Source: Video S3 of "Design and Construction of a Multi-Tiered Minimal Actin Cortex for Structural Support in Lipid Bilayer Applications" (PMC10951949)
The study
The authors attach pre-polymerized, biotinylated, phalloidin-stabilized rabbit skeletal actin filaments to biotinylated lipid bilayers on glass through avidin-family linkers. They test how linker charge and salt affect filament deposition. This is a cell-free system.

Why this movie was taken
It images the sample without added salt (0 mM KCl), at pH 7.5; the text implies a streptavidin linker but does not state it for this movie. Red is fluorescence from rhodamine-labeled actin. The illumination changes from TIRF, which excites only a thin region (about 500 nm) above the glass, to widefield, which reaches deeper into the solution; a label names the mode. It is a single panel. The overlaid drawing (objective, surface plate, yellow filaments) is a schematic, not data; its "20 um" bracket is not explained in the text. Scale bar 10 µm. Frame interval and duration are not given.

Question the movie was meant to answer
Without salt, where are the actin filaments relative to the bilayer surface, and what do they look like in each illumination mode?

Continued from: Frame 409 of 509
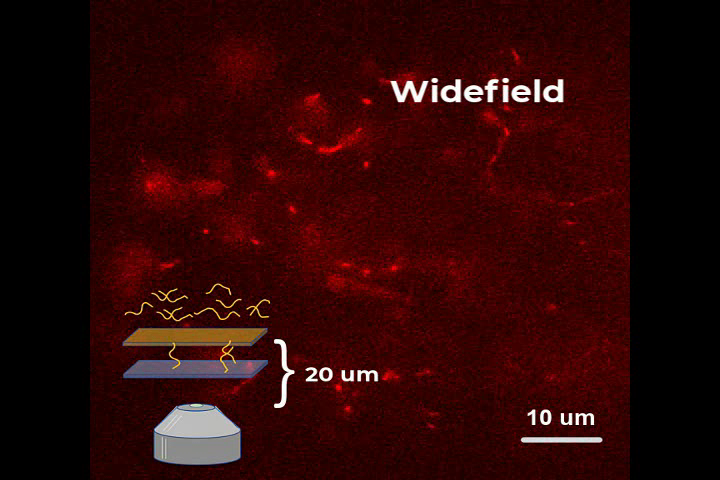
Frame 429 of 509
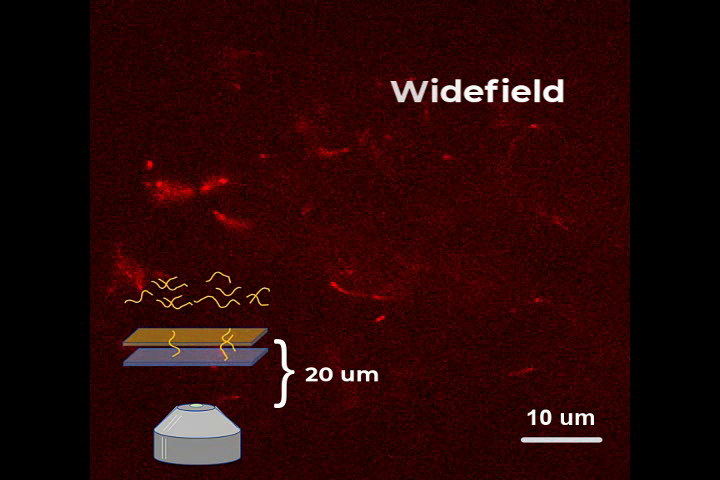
The actin filaments remain undocked as the image plane seems to approach the bilayer. The schematic coverslip nearly closes its gap with the plane, so my 20 µm estimate no longer applies, though the drawing gives no calibrated height.

Several blurred structures come into focus. Near the centre, the haze resolves into a gently curved filament about 9 µm long, supporting tilt or defocus over loss of actin. On the left, one patch sharpens into two pieces with a dark gap, and the smear below becomes a short curved segment. Refocusing probably contributes. Other filaments leave the plane instead: the arc near the top shortens, and the L-shaped path on the right breaks into faint pieces within a few frames, leaving its single-filament identity unproven.

The field ends darker and sparser. Filaments excluded from the surface could give this, but so could bleaching or altered illumination, especially as the widefield label begins to fade.

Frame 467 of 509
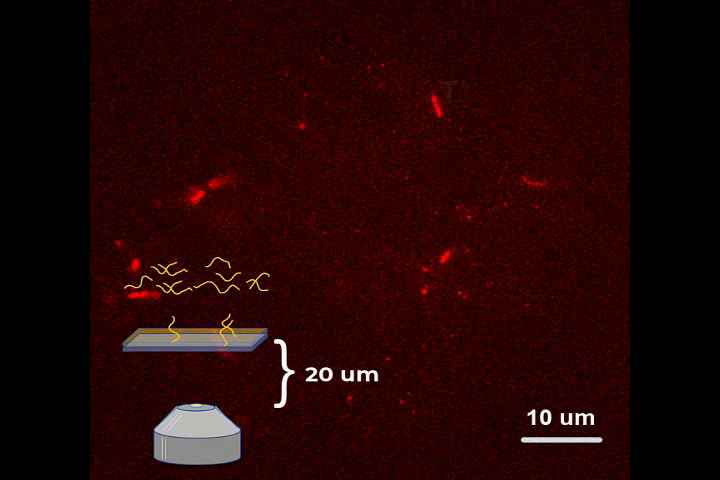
The bilayer region comes back into focus and still carries no actin filament layer. Small sharp rhodamine-actin puncta emerge, and about eight of them sit in the same arrangement as in the opening TIRF view, shifted together by about 1.4 µm. Chance alignment would match fewer than one, so these are the same surface-bound actin, out of focus during the widefield excursion rather than detached. A curved rod about 3 µm long at the right also reappears where a fainter one lay in that view, its inner tip displaced by the same amount, so it is probably a filament held at the surface.

Other actin still behaves as undocked or only partly held. A broad central haze sharpens into a rod about 2 µm long and then fades. The left-hand pair changes angle and joins or separates, and another rod about 3 µm long appears abruptly near the end. These look like filaments tipping, drifting or swinging near the bilayer.

The background haze falls as the schematic planes nearly merge and the widefield label gives way to a first letter of TIRF. Shallower excitation or refocusing, rather than actin loss, probably accounts for most of the emptying, which supports depth segregation but not charge as its cause.

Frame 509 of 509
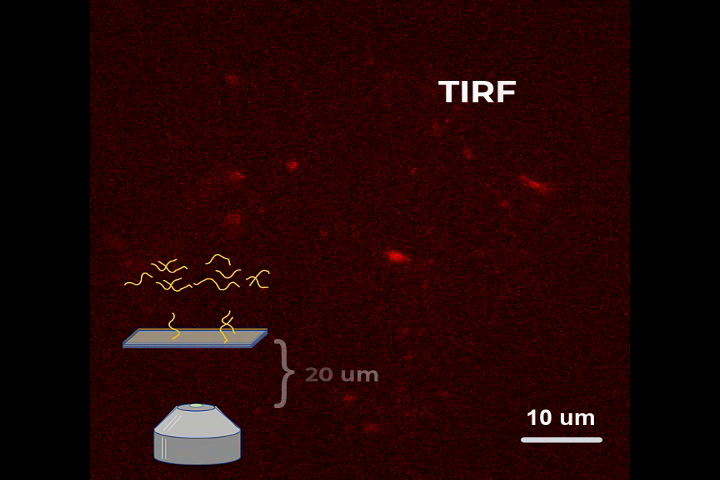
The system ends as it began: under TIRF the bilayer carries only sparse actin and no filament layer. As the label becomes complete, the rod near the top shrinks to a spot, returns as a rod around frame 487 and fades again, a repeat visit to one place that again suits a filament held at one point. A central rod lengthens to about 6 µm beside a few puncta, then only a compact spot remains, which is replaced by another about 5–6 µm away. The left-hand pair lines up, shortens to one rod and fades. These are probably filaments tipping or drifting through the shallow lit layer, some perhaps partly anchored.

The roughly 3 µm rod at the right stays in place throughout, as does the punctum near the lower edge, so both are probably tethered or stuck. Most fine puncta blur and fade together, which suggests defocus more than unbinding. The last ten or so frames are a held image, so their stillness shows nothing.

Without salt, then, filaments are plentiful in solution but are held at the bilayer, if at all, mostly at isolated points rather than along their length. Charge repulsion fits, but proof needs a salt or linker comparison.

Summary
In this cell-free system, phalloidin-locked actin filaments must come within nanometres of an avidin-family linker before biotin can hold them on the bilayer. Without added KCl few ions screen charge, so repulsion between negative actin and a negative linker could block that step. Times are frame numbers because no interval is given.

Under TIRF (frames 1–129; up to about 80 a held image), the surface carries at least fifteen fixed puncta and short rods that come and go, many returning to the same sites, as filaments held at one point would. As the image plane rises, the puncta fade together (mostly frames 150–170). From about frames 197–211, deeper excitation reveals many filaments, mostly about 4–10 µm long. Until about frame 409 they bend, turn, tip and drift separately, their apparent joins changing. Their median drift is about 1–2 µm per interval in one direction, with wide spread, while the surface puncta shift about 2 µm the opposite way over the movie. This suits an undocked suspension in weak uneven flow. As the plane returns (frames 429–467), the view empties and some of the original puncta reappear in the same arrangement. Frame 509 ends under TIRF with a few spots and rods and no filament layer.

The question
The movie answers this partly. It is clear on appearance: TIRF shows sparse puncta and short rods (frames 1, 129, 509), whereas widefield shows numerous long, straight or curved filaments amid haze (frames 211, 333, 393). It also indicates that most visible filaments lie in solution, with some actin held at the bilayer at isolated points; the returning puncta argue against simple loss of bound actin.

Their exact height is less certain. Focus and illumination change together and there is no continuous calibrated depth series. The 20 µm bracket probably marks the greatest image-plane height, since a companion movie carries the same bracket marked 15 µm, but it stays on screen after the planes merge. The movie does not show that charge causes the poor capture. A companion TIRF movie labelled 0 M KCl, attractive, builds a dense filament layer within minutes, so lack of salt alone does not prevent deposition; linker charge is a likely difference, but that movie does not name its linker.

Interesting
1. About eight puncta keep their arrangement from the opening TIRF view to frames 453–467, and a roughly 3 µm rod keeps its place among them to the end. They may be biotin-tethered or stuck to bilayer defects. I am confident they are immobile, but not why. Free-biotin blocking, linker-free bilayers and a lipid dye would help to separate these.

2. Rods under TIRF recur at fixed sites, with repeat visits typically within 0.3 µm where chance would give about 2 µm; one lies about 5 µm from a fixed punctum and is briefly joined to it by an arc (frames 82–131). One-point tethering is likeliest, though slow free filaments could linger. Confidence is moderate. End-labelled filaments, or a faster depth series, would test this.

3. Some groups keep contact while rotating, such as the Y-shaped one around frames 375–385, although its joins later change. Overlap is likeliest; entanglement or stray linker crosslinks remain possible. Confidence is low. Two-colour filaments in fast confocal stacks, with and without linker, would test this.

4. Filaments appear to lie micrometres above the bilayer, far beyond the nanometre-scale reach of charge repulsion. Part of the sparse TIRF view may come from its thin slice, or from the steric cost of fitting long rods near a wall. This is a guess. Depth profiles over neutral, linker-free bilayers, using different filament lengths and salt levels, would separate steric from charge effects.

